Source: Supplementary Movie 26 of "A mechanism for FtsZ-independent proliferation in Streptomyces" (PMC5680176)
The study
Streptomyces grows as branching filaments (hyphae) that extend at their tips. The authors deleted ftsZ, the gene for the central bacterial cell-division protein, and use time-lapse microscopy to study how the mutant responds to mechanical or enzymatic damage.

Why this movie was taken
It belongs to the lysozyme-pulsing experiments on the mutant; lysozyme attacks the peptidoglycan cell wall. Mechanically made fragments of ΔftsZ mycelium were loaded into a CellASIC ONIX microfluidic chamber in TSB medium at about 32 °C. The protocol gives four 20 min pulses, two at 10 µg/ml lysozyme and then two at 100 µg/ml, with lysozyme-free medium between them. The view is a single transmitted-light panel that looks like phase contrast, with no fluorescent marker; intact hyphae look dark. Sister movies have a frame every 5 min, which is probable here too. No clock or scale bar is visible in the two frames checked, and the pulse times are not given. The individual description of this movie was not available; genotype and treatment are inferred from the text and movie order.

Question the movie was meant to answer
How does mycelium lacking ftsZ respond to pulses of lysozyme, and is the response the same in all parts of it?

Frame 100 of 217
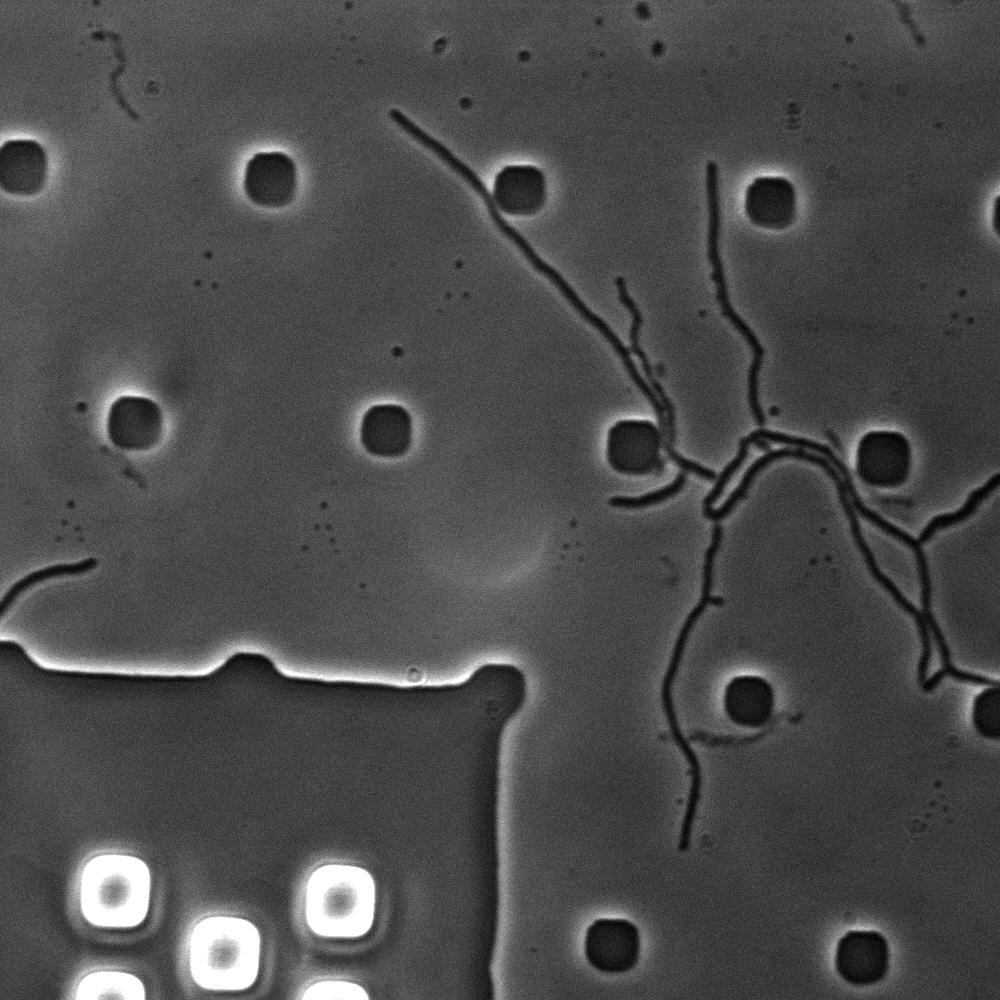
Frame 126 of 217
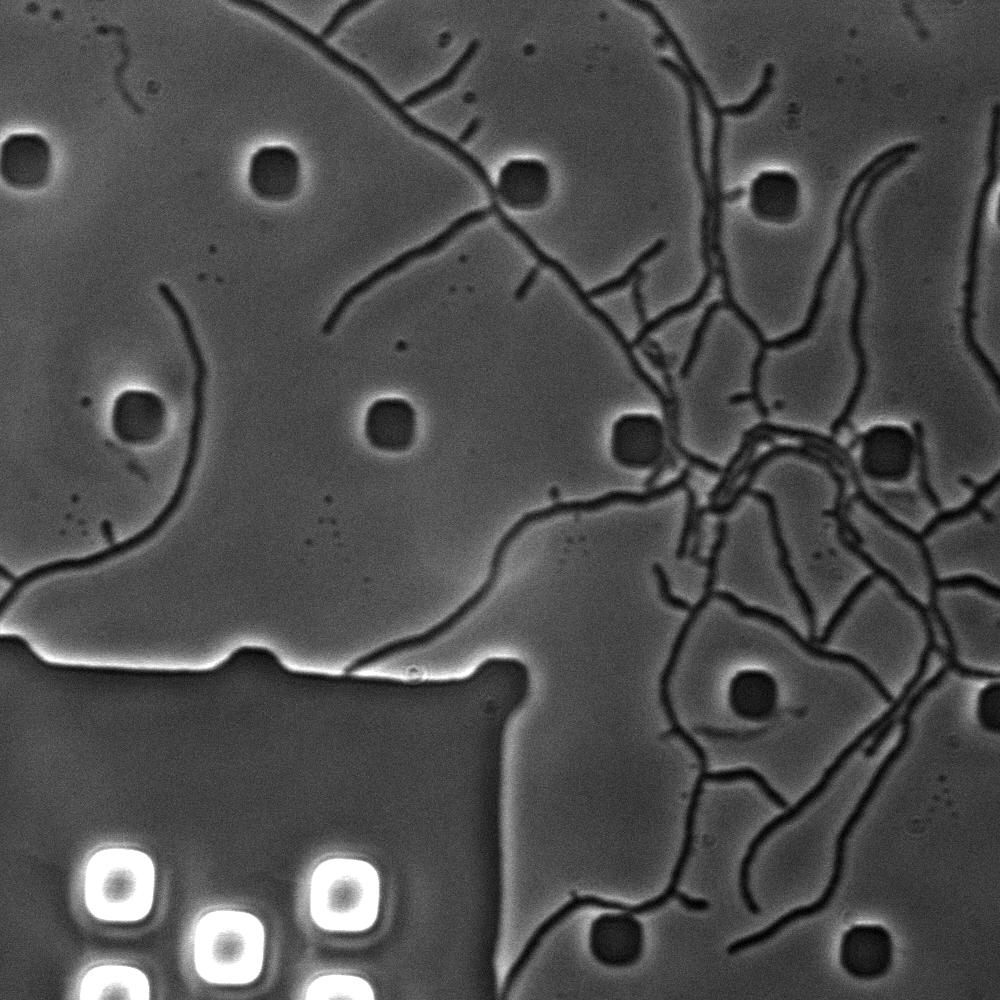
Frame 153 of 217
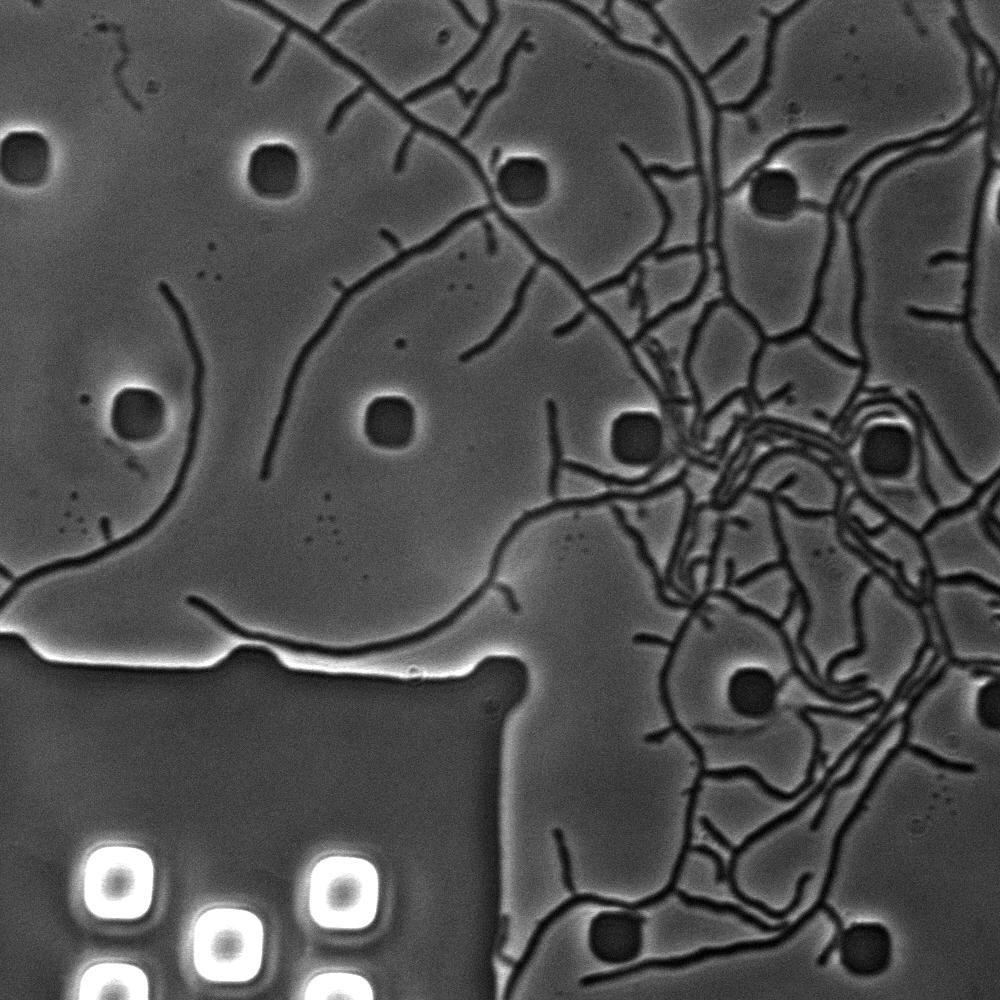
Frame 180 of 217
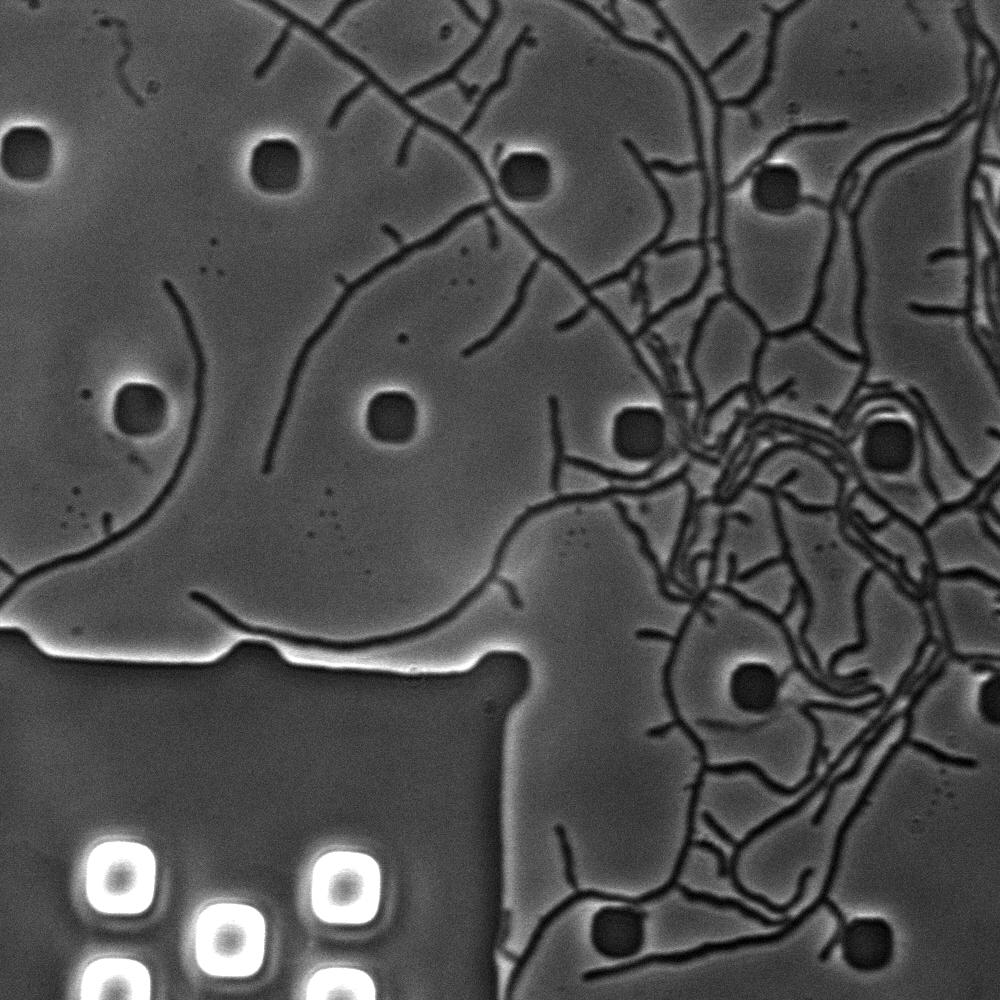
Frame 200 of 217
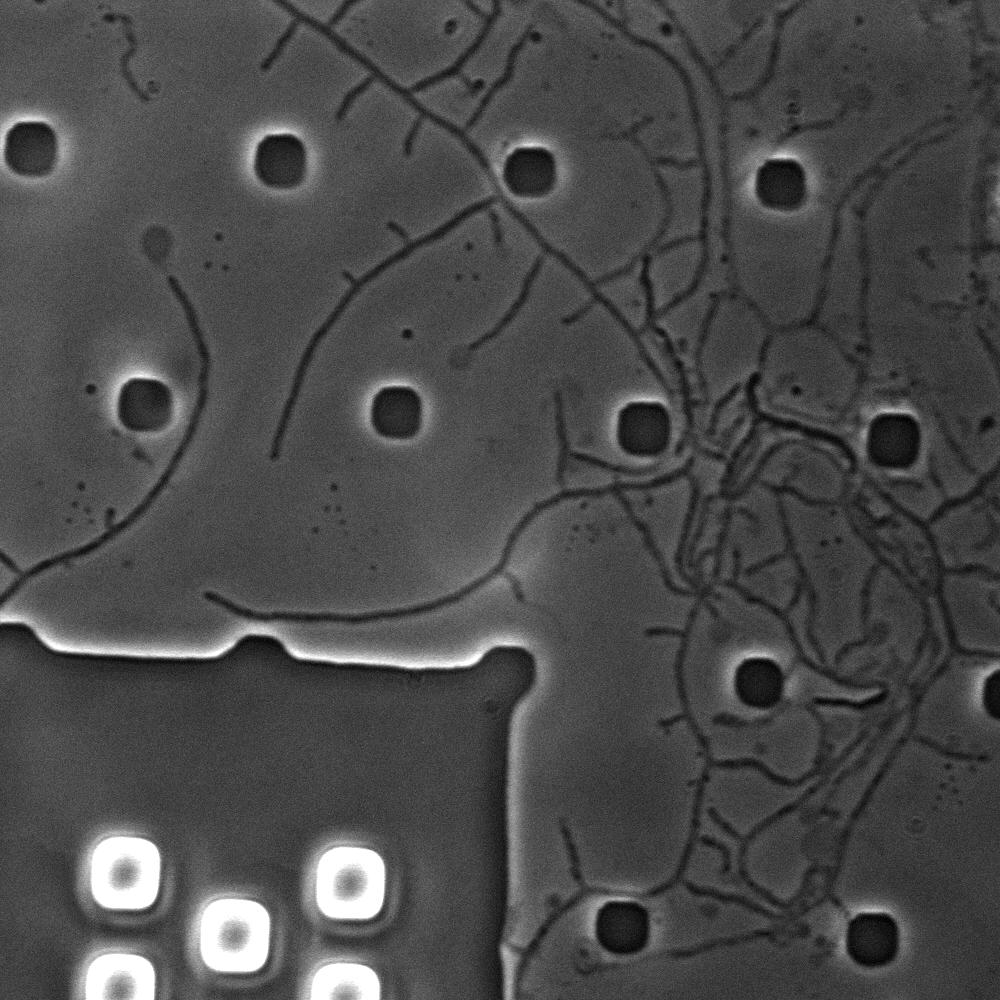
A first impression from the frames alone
Growth arrests abruptly, at different times in different mycelia, without emptying. The left-hand hypha and its spur stop at about frame 120, the main network between 140 and 141, and the right-margin hyphae stop moving by about 164. Visible hyphae stay dark, and those that can be followed do not resume before lysis. Old axes and young spurs of one network stop together. Inference: each stop is carried through shared cytoplasm, for example by loss of pressure, loss of ions or membrane potential, or a released signal. Alternatively, separate lysozyme pulses may catch mycelia at different thresholds. Pulse times are not known.

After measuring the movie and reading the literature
Connected bacterial filaments stop growing together, still dark
In a Streptomyces mutant without internal cross-walls, all 10 tracked tips (2 of one filament system, 8 of another) stopped within one 5-minute frame during lysozyme pulsing, the two systems 20 frames apart, and stayed dark until they burst hours later.

Streptomyces grows at tips, and the ftsZ mutant lacks cross-walls, so a mycelium may be one long cell. What first needs saying is what cannot be tested: pulse times are unpublished, there are no mock pulses, and nothing reports pressure or membrane potential. The cause of the stops is therefore open.

The stops are real. The left hypha and its spur (2 of 2 tips) stop at frame 121; the main network (8 of 8 tracked tips, old and young) stops at 141. Four more kymographs agree by eye. None of the 10 tips resumes before lysis, beyond 1-2 px noise in one spur. Hyphae stay as dark as before and pale together only at 198-203. Drift and focus do not explain this.

Two corrections. A third stop at 164 is not established: margin spurs stop with the network, and later movers are mostly out of frame. And the network had paused at 128-130 and recovered.

Arrest while dark recurs in 3 of 4 further mutant pulse movies, with Movie 25 mixed, and a lasting arrest is absent in the one wild-type pulse movie.

Two explanations are now close. In the first, a small leak is shared through undivided cytoplasm. In its favour, tips of one system stop in one frame while the neighbouring network keeps growing, and the left hypha begins to shorten exactly at its arrest. Against it, that shortening is about 0.5% at once, and the main network shows no step in trunk length or width. In the second, each pulse directly stops whichever mycelium has reached its threshold. In its favour, Movie 25 drops at 121 and 165, part of Movie 21 at 161, and wild type has mild dips near 121 in 2 of 3 regions and near 140 in one; Fig. 3b shows wild-type lysis at 595-605 min. Against it, the wild-type dips are small, and the pause at 128 and the arrest at 131 have no clear wild-type counterpart. I give 45% and 40%; both may act together.

The source paper already reports mutant colonies that stopped 'as if turgor was lost' yet stayed phase dark 'for reasons that are not clear', though under constant lysozyme; its figures show no growth curves. E. coli 'leakers' that lose GFP but stay dark are a precedent. What is left is timing: synchrony, staggered neighbours, one recovered pause, and about 4.7 h from network arrest to lysis. It puts numbers on a reported puzzle.

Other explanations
1) Pulses act directly; each mycelium (or each tip) crosses a threshold at a given pulse, with no transmitted signal: about 40%. For: Movie 25 drops at about 121 and 165; Movie 21 lower part drops at 161 (3692 to 976); wild type has mild dips near 121 in 2 of 3 regions (ratios 0.66 and 0.57; 1.11 in the third) and its upper-right region has its lowest of 71 three-frame windows at 140 (0.66), next to the arrest at 141. The 128-130 pause lasts about as long as a pulse. Fig. 3b has wild-type lysis at 595-605 min, frames 120-122 if time zero is frame 1. Against: arrest at 131 in Movie 21 and the pause at 128 have no clear wild-type counterpart (ratios 0.93-1.58); the wild-type dips are small and region-dependent; whether movies share a clock is assumed. A combination with the best explanation is possible.
2) Pressure or flow change alone: about 5%. Not field-wide at 121; no mock pulse exists.
3) Signal or loss of tip machinery through shared cytoplasm without a leak: about 7%, untested.
4) Nutrient exhaustion or crowding: about 3%; sparse tips stop too and the stop is sharp.
5) Drift, focus, repeated frames: rejected.

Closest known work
Nearest: PMC5680176 (source, opened): same mutant and enzyme, whole-colony arrest while phase dark, under constant lysozyme. Left as new: timing, synchrony, different times in neighbouring mycelia, arrest under pulses, and a recovered pause.
PMC3869158 (passages opened): E. coli after downshock; some cells lose GFP yet stay phase dark, others burst. Same dissociation of leak and darkness; different organism and trigger, no network.
PMC8748795 (passages opened): S. venezuelae sepX mutant lacking cross-walls has frequent lysis and Z-ladders through the whole mycelium. Same mycelium-wide behaviour; no lysozyme, no arrest.
PMC4909990, PMC4990651 (listing only): proposed compartmentalising cross-membranes in Streptomyces. PMC5519613 (listing only): apical growth in Aspergillus after cutting a neighbouring compartment.

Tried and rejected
Searched for pulse marks in pillars, focus, background and drift: none; the drift saw-tooth of 6-13 frames is not a pulse mark. Window-dip scan at 121, 128, 141 and 162 across four movies: mixed, supports pulse timing for 121, 141 and 162 only weakly in wild type. Trunk contraction in the main network: no step. Hyphal narrowing: none clear. Left-hypha contraction script failed in a check and was rerun in a check. Tracking failed for botL, T6, LR and right spurs; these were read by eye and are not in the counts. Some dot and pillar patches gave unusable registration. Dense regions mix growth, crowding and sideways motion, so their area traces are qualitative.

